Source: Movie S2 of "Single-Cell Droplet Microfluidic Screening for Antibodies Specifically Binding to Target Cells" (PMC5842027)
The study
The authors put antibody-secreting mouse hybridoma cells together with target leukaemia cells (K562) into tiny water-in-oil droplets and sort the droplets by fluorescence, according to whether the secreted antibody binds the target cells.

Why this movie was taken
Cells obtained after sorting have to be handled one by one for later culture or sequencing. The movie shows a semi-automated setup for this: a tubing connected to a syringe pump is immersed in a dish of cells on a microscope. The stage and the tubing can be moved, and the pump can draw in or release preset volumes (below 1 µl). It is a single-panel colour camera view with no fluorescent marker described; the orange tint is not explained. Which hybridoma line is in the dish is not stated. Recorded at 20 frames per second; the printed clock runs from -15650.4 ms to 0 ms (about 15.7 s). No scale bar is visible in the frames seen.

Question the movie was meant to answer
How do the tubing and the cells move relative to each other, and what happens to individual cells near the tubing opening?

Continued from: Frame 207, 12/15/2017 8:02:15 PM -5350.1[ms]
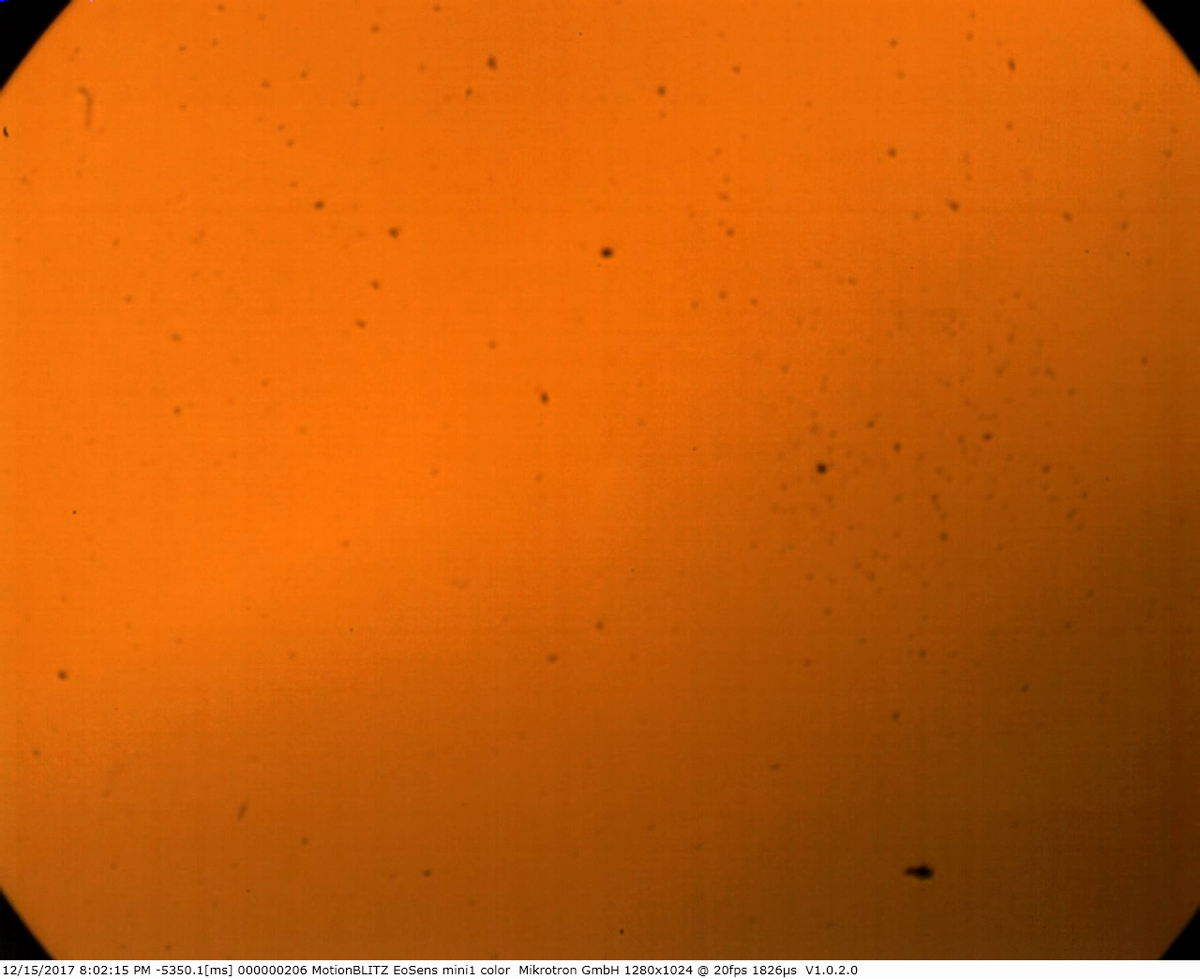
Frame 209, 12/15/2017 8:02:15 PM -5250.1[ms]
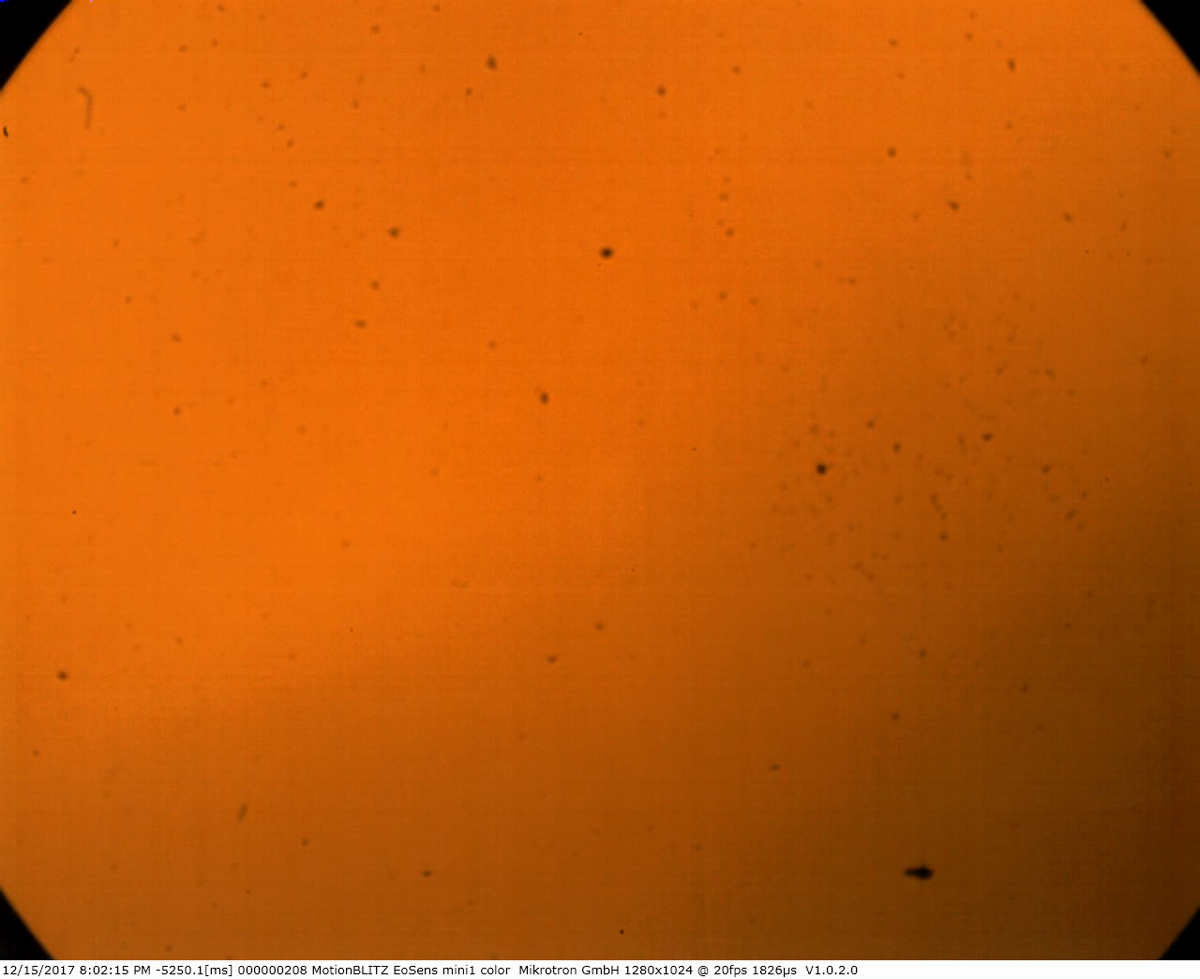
The tubing carrying the picked cell is probably touching the liquid at the presumed destination, although neither is seen yet. Within these 100 ms the light across the field shifts: the bright side dims by about 4 per cent, mainly in the last 50 ms, while the shaded side changes the opposite way and ends slightly brighter. The specks in the optics stay fixed. Lamp or camera flicker should change the whole field together, so this is more likely a real change in the liquid surface or in something crossing the light. It is roughly the reverse of the jump seen when the tubing probably left the source medium, which is why a tubing meeting the surface is the best guess; a small vessel movement would be an alternative.

If both readings are right, the cell spent about five seconds in fluid held by the tubing out of any dish. No round, refractile body enters and no tubing mouth appears, so nothing has visibly been deposited and no second cell threatens the one-producer origin of the sample.

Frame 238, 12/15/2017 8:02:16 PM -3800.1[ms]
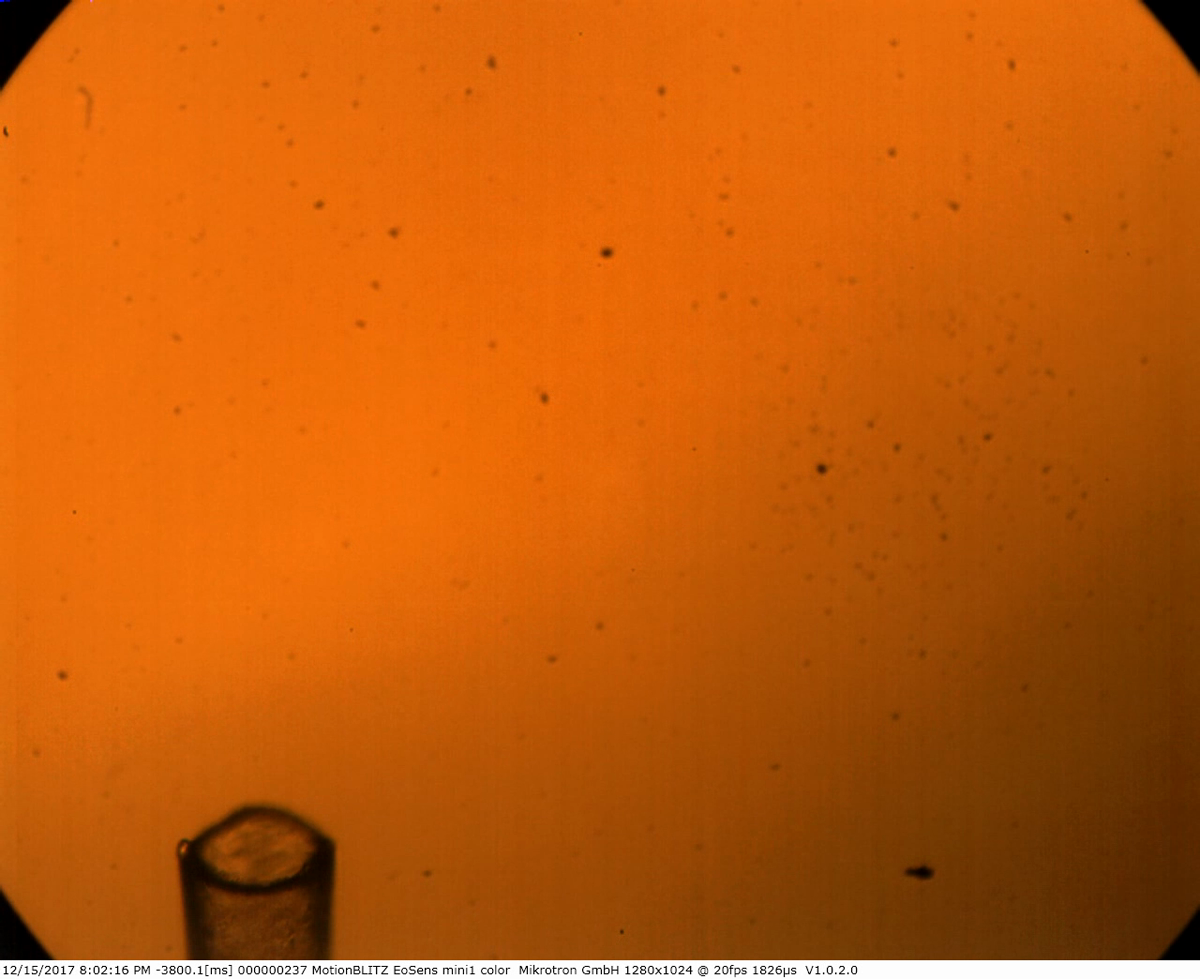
The picked cell is now probably back in view of the objective, hidden in the tubing, which has been brought into its presumed destination. The altered shading of the last note largely persists, with only a small partial recovery near -4700 ms, as expected if the tubing had already met the liquid surface outside the field. The mouth then enters at about -4000 ms and has nearly stopped by -3800 ms. The fixed specks cannot show whether tubing or stage moved.

No round, refractile cell lies outside the mouth, so release has not visibly begun. Faint mottling inside the opening could be tubing wall, debris or a cell. The mouth is fairly sharp, so a cell expelled just in front should be visible, though the well floor may lie at another depth.

A small bright body remains on the rim, probably the same one seen in the source dish. If the tubing left the liquid during transfer, as the shading suggests, a loosely held cell might have been stripped off, which favours a burr or firmly stuck debris. A carried-over cell, which could compromise single-cell origin, is not excluded.

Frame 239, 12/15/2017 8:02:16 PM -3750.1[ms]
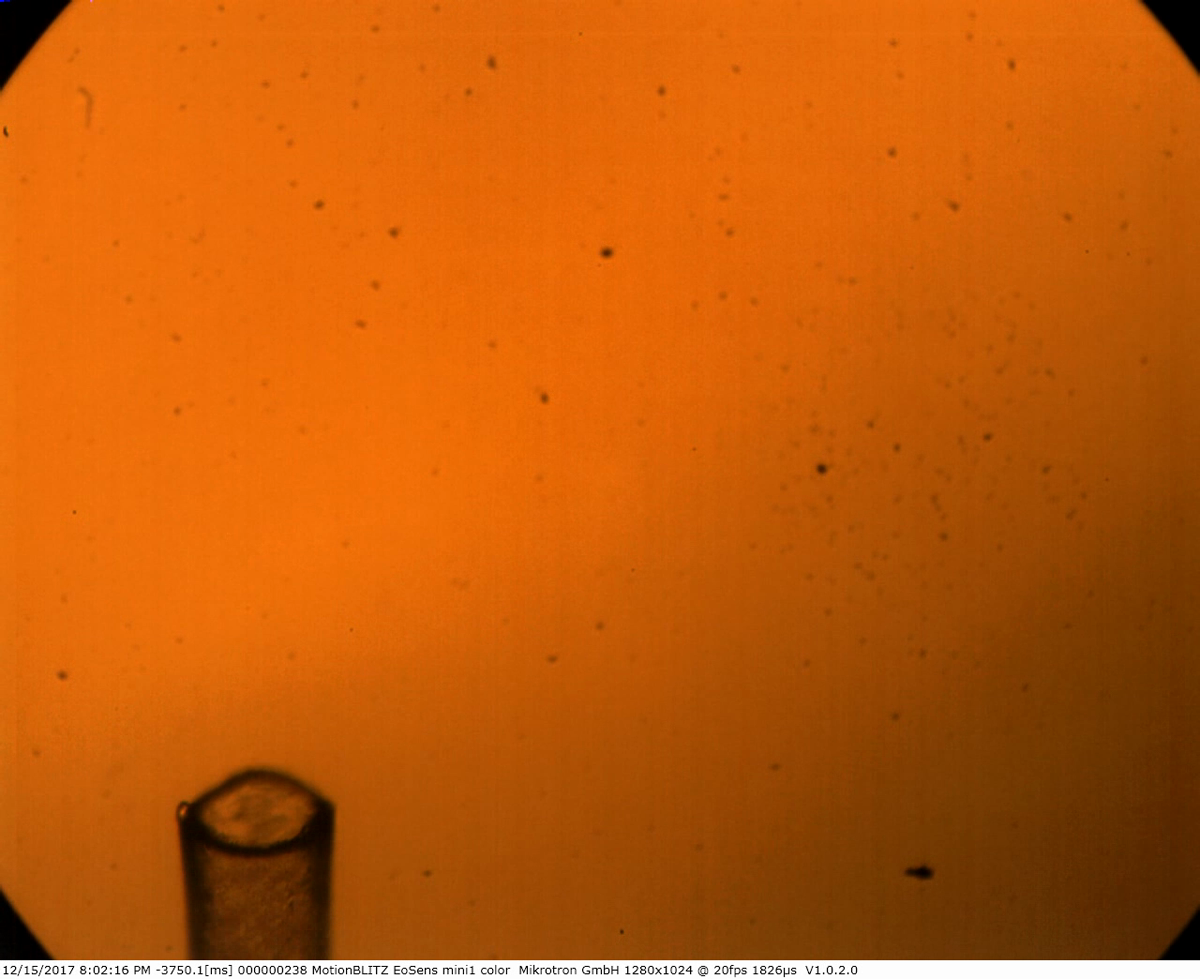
The picked cell, if it is still in the lumen, is being carried further into its presumed destination, but it has not visibly been released. The mouth advances about a quarter of its own width in 50 ms, roughly two to three cell diameters. This is slower than the withdrawal from the source dish, and a slower approach would stir the medium less, though whether that is intended is a guess.

No round, refractile body appears ahead of the mouth or is pushed aside. In the source dish the moving tubing dragged loose cells, so the absence of any such response here slightly strengthens the case that no resident cells lie close by.

The faint mottling in the opening keeps nearly the same place relative to the rim. That fits tubing wall or stuck material, although a cell riding in still fluid would also keep pace, so outflow is not indicated. The bright rim body travels with the tubing too, which again suggests firm attachment.

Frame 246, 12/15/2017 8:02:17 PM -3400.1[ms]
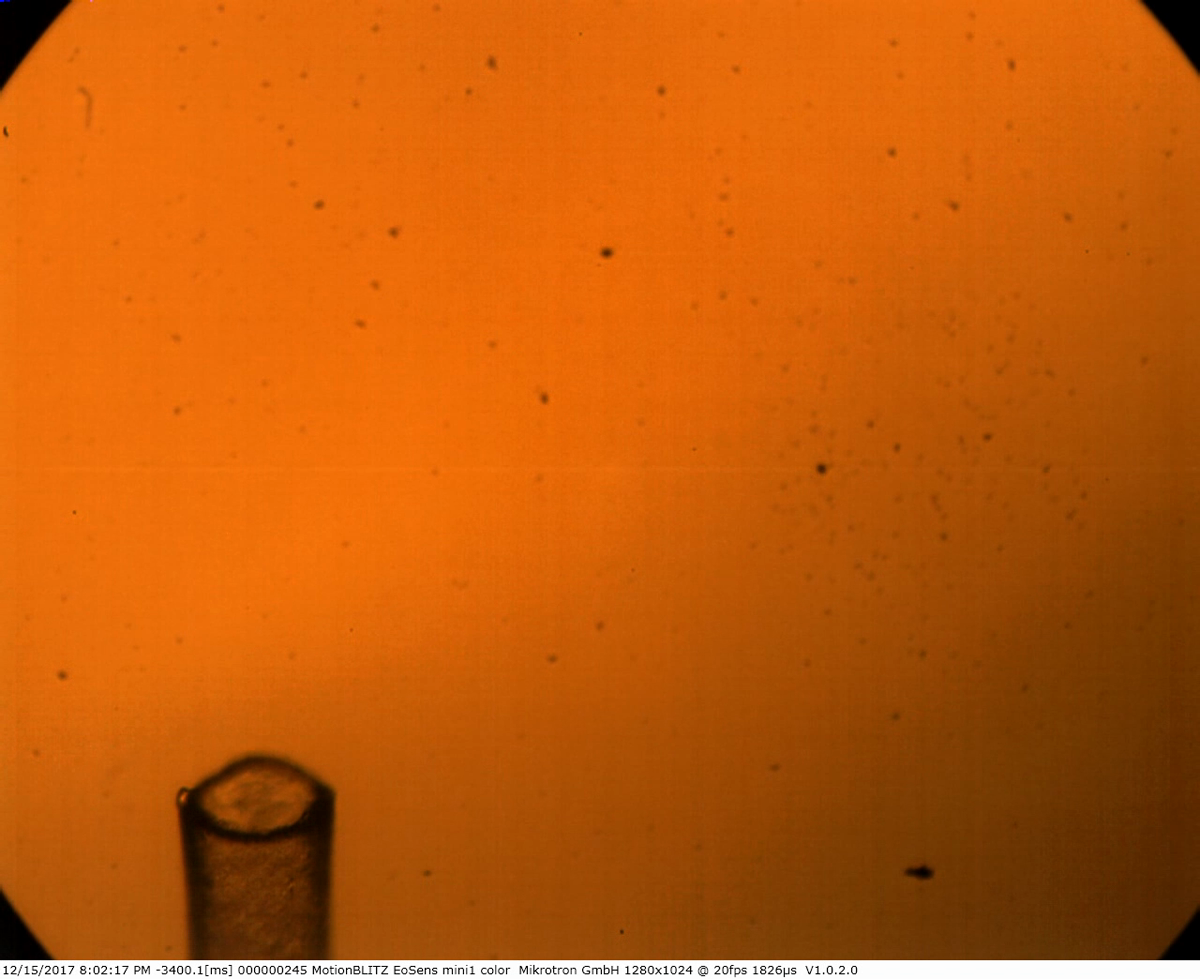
The picked cell, if it is still in the lumen, has been brought almost to rest in its presumed destination, and no release is visible. The tubing advances about one cell diameter in the first 50 ms, recoils slightly and holds to within a fraction of a diameter, then edges forward by about half a diameter in the last 50 ms, which may be vibration or the start of another advance. At this scale viscosity should stop the surrounding medium almost at once, so a cell near the mouth should not coast out on its own and would probably need pumped flow to leave.

No round, refractile body emerges or drifts past the rim. The mottling inside the opening keeps its pattern for the whole interval, which favours tubing wall or stuck material over a cell in moving fluid. The bright rim body also stays attached through this stop. With no loose cell or particle to trace flow, a slow outflow of clear medium could still be under way, and the cell's viability remains unknown.

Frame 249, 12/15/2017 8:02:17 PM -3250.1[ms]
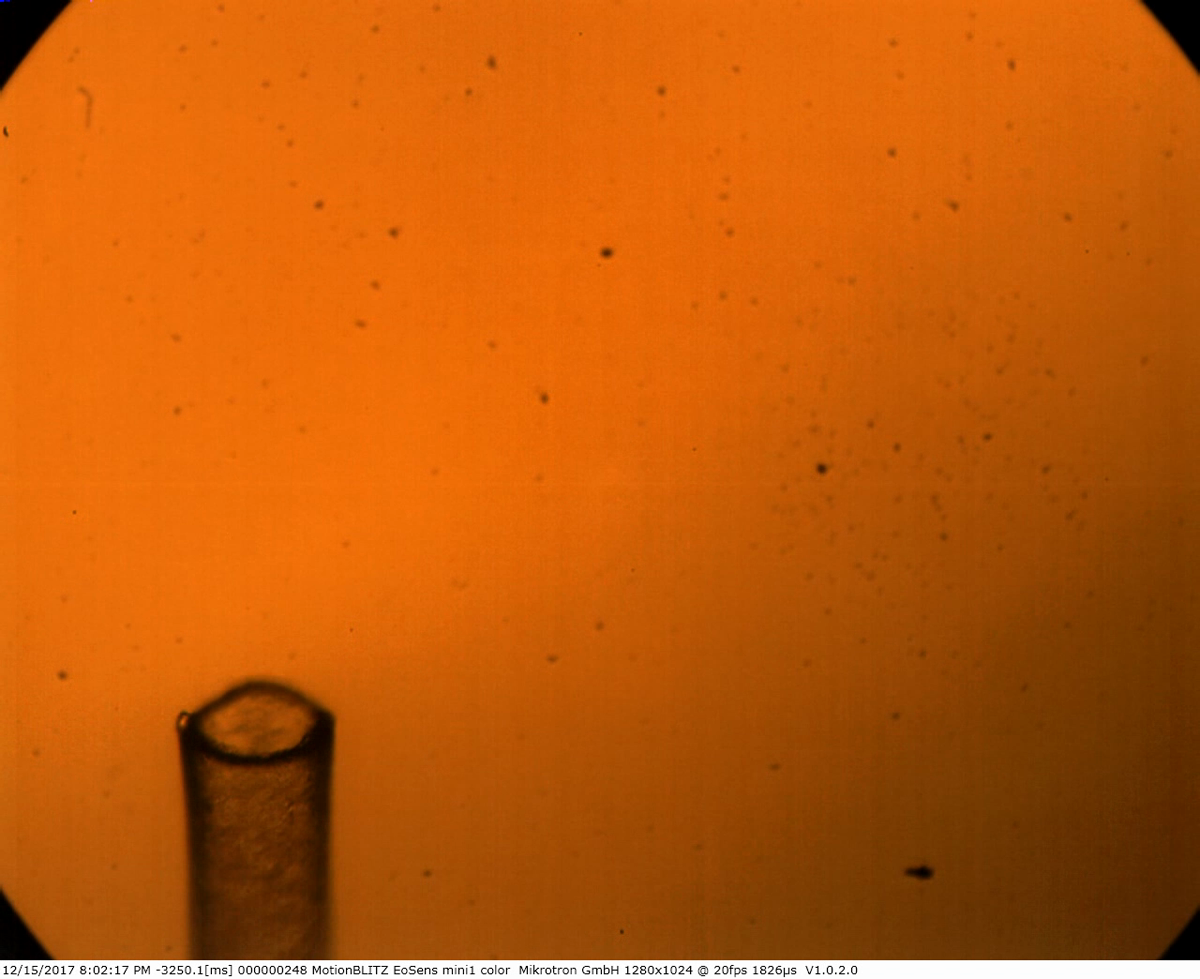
The picked cell, if it is still in the lumen, is being carried deeper into its presumed destination, so the near rest of the last note was only a pause. The mouth advances about half its own width, some five to six cell diameters, in 150 ms; each 50 ms step is uneven, slowing in the middle and then picking up again, as small manual or motorised corrections would be. The background shading barely changes meanwhile, which weakly favours the tubing moving rather than the vessel.

No round, refractile body emerges or is pushed ahead of the rim, so release is still not visible. Viscous drag should carry a cell in the lumen along with its column of medium, so this advance alone would not be expected to expel it. The mottling in the opening and the bright rim body both keep pace with the tubing, as tubing wall and stuck material would. Slow outflow of clear medium and the cell's viability remain undetectable.

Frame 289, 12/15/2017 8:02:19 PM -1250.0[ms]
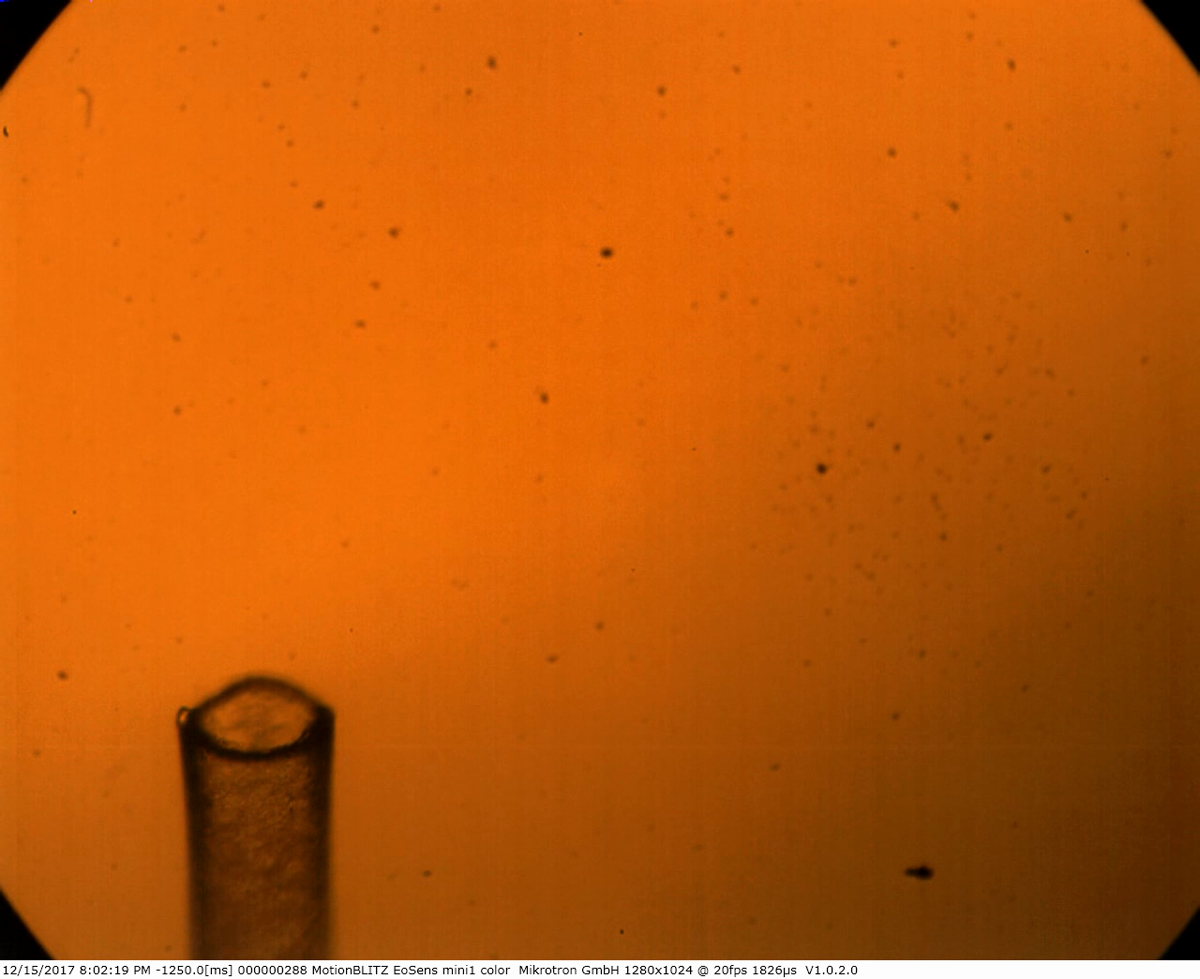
The picked cell, if it is still in the lumen, is being held at its presumed destination, with no visible release in these two seconds. The tubing overshoots by less than a cell diameter, settles back within the first 0.25 s and then stays still. No round, refractile body crosses the rim or appears ahead of it, and the mottling in the opening and the bright rim body are unchanged. Two seconds of fixed mottling make wall texture or stuck material more likely than a freely suspended cell.

The cell was last traced some eighteen cell diameters up the tubing, still moving inward, so either the pump has not started or the cell has not yet travelled back. About eleven seconds have passed since it entered. A cell of this size should sink only several micrometres per second, so it may have fallen a few cell diameters, enough to approach the lower wall. Flow is slowest there, so expelling it could take more volume than drawing it in. No moving trace is found along the visible shaft, and its viability remains unseen.

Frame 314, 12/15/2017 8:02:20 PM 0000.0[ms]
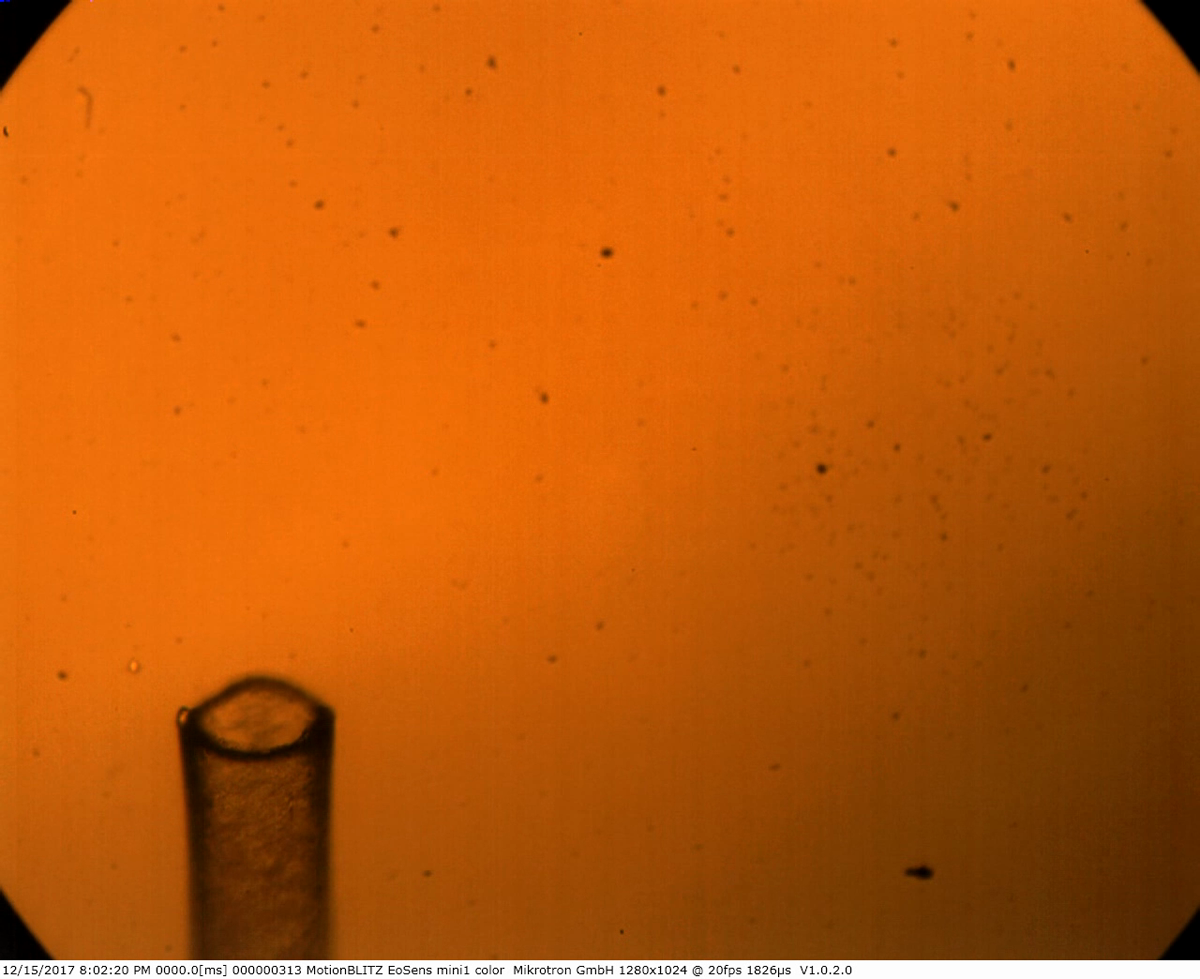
Outflow has now expelled a single cell into the destination, the reverse of the capture. A faint moving trace comes down the shaft by -750 ms, a round, refractile cell shows inside the opening at -600 ms, and by -550 ms it lies just outside the rim, while the tubing stays still. Arrival from beneath the tubing is therefore unlikely. Inside the shaft it moves about three cell diameters per 50 ms, four to five times faster than when it was drawn in, so the pump probably pushed harder than it had pulled. Outside it slows to less than half a diameter per 50 ms by the end, as expected where expelled medium spreads out; the pump may also be stopping.

The cell leaves to one side, about three diameters off the lumen's midline, whereas it had entered close to the midline. Bends in the tubing or handling in transit could have shifted it; sinking alone would not, if the view is along the vertical.

The rim body withstands the outflow, so it is firmly stuck and is not the released cell. The mottling also persists, supporting wall texture. Only one cell emerges, as single-cell culture or sequencing requires. It looks intact after roughly 12 seconds in the tubing, but viability is not tested, and identity with the captured cell is very likely rather than proven, because it was out of sight for most of that time.

